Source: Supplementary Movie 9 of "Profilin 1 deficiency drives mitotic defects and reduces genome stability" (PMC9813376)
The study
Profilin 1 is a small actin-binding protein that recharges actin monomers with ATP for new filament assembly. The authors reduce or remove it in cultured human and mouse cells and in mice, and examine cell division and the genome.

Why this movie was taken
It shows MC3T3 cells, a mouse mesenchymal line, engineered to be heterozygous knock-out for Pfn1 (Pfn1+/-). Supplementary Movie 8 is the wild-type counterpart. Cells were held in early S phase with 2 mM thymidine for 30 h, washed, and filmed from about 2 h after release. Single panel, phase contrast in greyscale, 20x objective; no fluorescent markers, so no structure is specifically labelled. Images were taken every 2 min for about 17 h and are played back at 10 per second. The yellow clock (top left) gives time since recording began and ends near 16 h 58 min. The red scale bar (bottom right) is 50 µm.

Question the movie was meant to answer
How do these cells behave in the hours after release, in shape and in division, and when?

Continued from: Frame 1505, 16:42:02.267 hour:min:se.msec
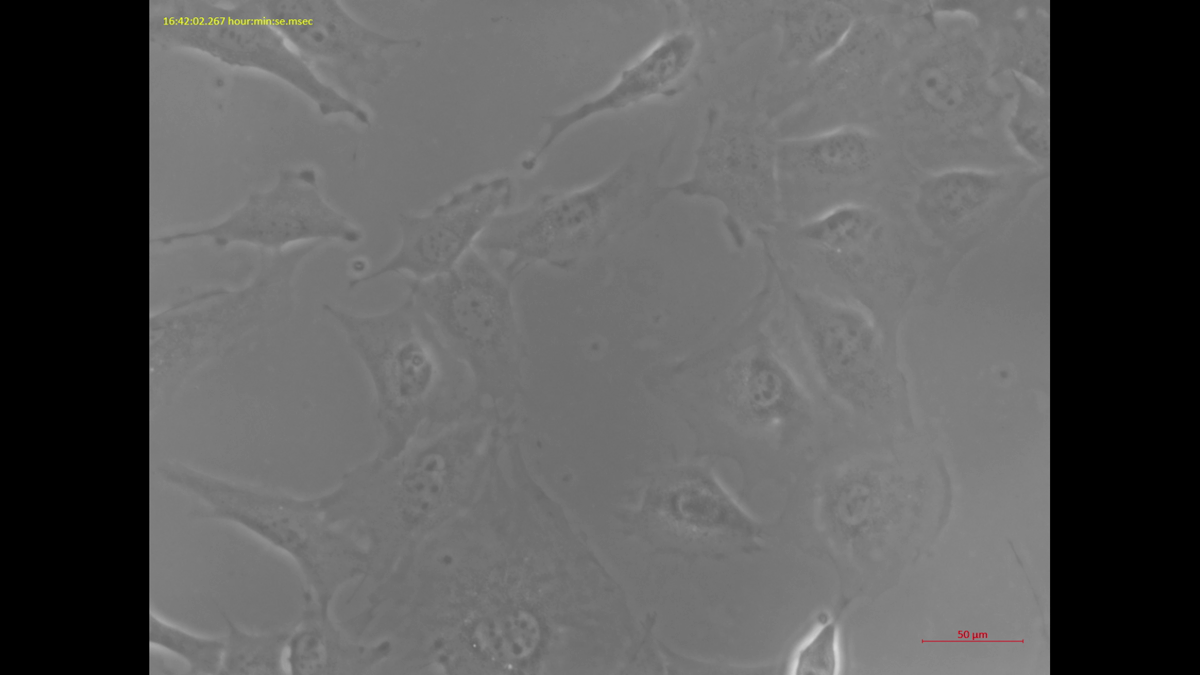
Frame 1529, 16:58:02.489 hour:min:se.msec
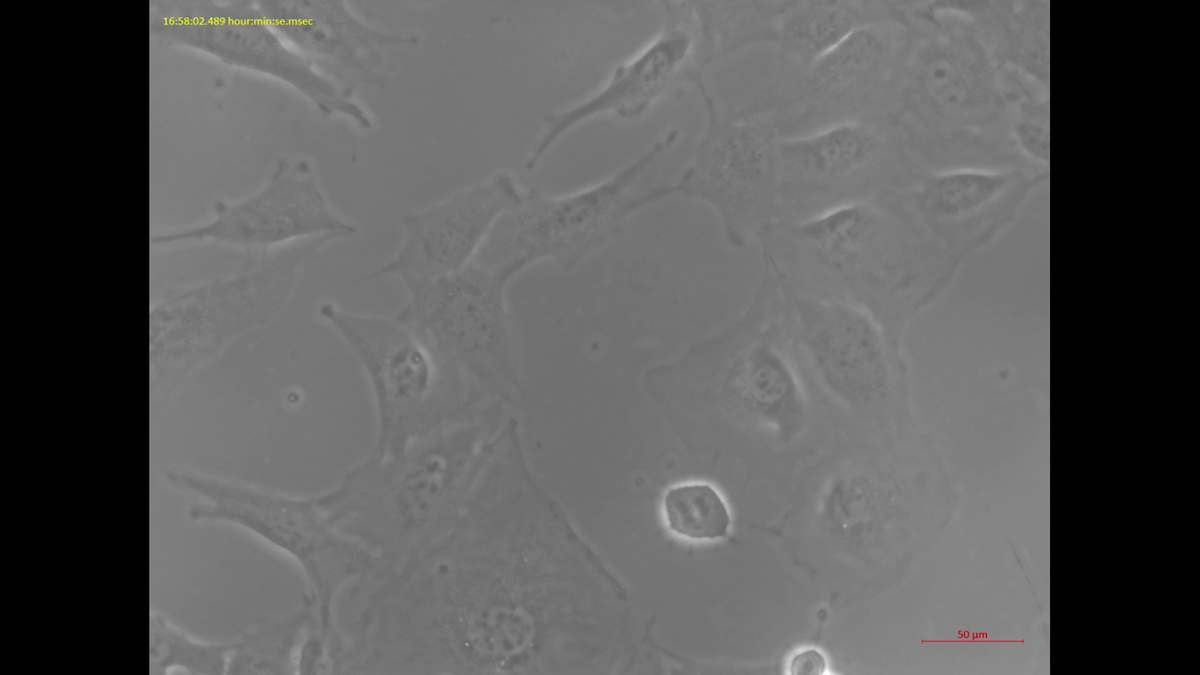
The cell beside the large gap enters mitosis about 19 h after release. It withdraws its lamella abruptly at 16 h 44 min, and by 16 h 46 min its body is a bright-haloed triangle held at two corners. These anchors let go as it rounds, and by 16 h 54 min a dense central bar, probably the metaphase plate, has formed. At 16 h 58 min the bar seems to be two parallel bands, which suggests early anaphase, but no furrow is visible before recording ends.

The lower-margin cell is rounded by 16 h 48 min and divides: by 16 h 54 min a deep cleft separates two bright-haloed bodies, and the cleft is still there at 16 h 58 min. Smooth outlines argue against blebbing, although the image edge hides part of both daughters.

The giant cell's single granular nucleus measures about 32 µm across, without direct evidence of failed cytokinesis.

With one Pfn1 copy, entry and furrowing work in the clearly followed cells, although rounding can be late or incomplete. Entries span roughly 7.5 to 19 h after release, so synchrony is loose; whether that reflects Pfn1 dosage needs the full wild-type comparison.

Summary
After thymidine washout, these Pfn1+/- cells stayed flat and motile for hours, probably finishing S phase and G2. They then entered mitosis one or two at a time. Fully visible cells furrowed near 5 h 42 min, 6 h 56 min, 7 h 42 min, 8 h 52 min, 12 h 4 min, 13 h 46 min and 14 h on the clock. Two more, partly out of view, divided near 16 h 2 min and 16 h 54 min.

Each fully visible dividing cell withdrew its lamella, often within 2 to 8 min, stayed angular on a few anchors, and furrowed about 18 to 24 min after retraction began. Falling adhesion, rising cortical tension and then an actomyosin ring probably drive this sequence, as known from other cells. Rounding was late or incomplete: the first cell contracted, relaxed and divided from an angular shape, and the upper-central cell eased slightly before rounding. Daughters regained processes within minutes and were mostly flat within about half an hour. Some sisters stayed connected longer.

Between divisions, cells crawled, closed gaps and held concave edges, probably under actomyosin tension. One Pfn1 copy therefore supports protrusion, retraction, furrowing and respreading.

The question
The movie answers this partly. It shows flat interphase (0 h), an anchored, angular metaphase cell (5 h 34 min), a rounded cell entering anaphase (6 h 54 min), a deep furrow beside a retracting cell (13 h 46 min) and a late mitotic cell (16 h 58 min). Furrows span about 7.5 to 19 h after release, so division is loosely timed.

Nine divisions reached two bodies, and I saw no definite cytokinesis failure. The left-edge cell was unresolved, one cell was in apparent anaphase at the end, and abscission was never proven. The authors' legends place most mitoses at 7 to 9 h of recording here and 4 to 6 h in the wild type, and report repeated attempts at rounding in these cells. In this field only three of eleven mitoses fall between 7 and 9 h, so the delay is better judged from many fields. The first cell is the clearest interrupted rounding; earlier reversible thickening occurred with interphase nuclei and is not clearly a mitotic attempt.

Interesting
1. Rounding often lags behind chromosome alignment. Metaphase plates, or bars that are almost certainly plates, lay in still-angular cells in six of seven fully visible divisions (for example 5 h 34 min, 6 h 44 min, 8 h 36 min, 13 h 32 min). In the first cell the halo then shrank by half before furrowing. Lower Pfn1 might weaken cortical tension, but the link need not be simple: in HeLa cells, Cdk1 phosphorylates the formin DIAPH1 and blocks its binding to profilin 1, which keeps metaphase tension steady (PMC6395754). In the first 4 h of wild-type Movie 8, one cell also stayed angular for about 12 min before rounding, while none of three mitotic cells clearly relaxed midway. I am confident of the shapes, not the cause. Film labelled histones and actin in both genotypes, measure circularity and tension at metaphase, and restore Pfn1.

2. One huge flat cell along the bottom has a single granular nucleus about 32 µm across (16 h 58 min). It could be polyploid after an earlier failed division, or senescent or simply well spread. My confidence is low. Test DNA content, chromosome FISH, centrosome number and senescence markers.

3. The left-edge cell rounded, blebbed vigorously and respread, but I never traced two daughters (8 h 40 min to 9 h 38 min). This could be an unstable cortex, failed cytokinesis or a daughter out of view. My confidence is low. Track such cells with membrane and histone markers in a wider field.

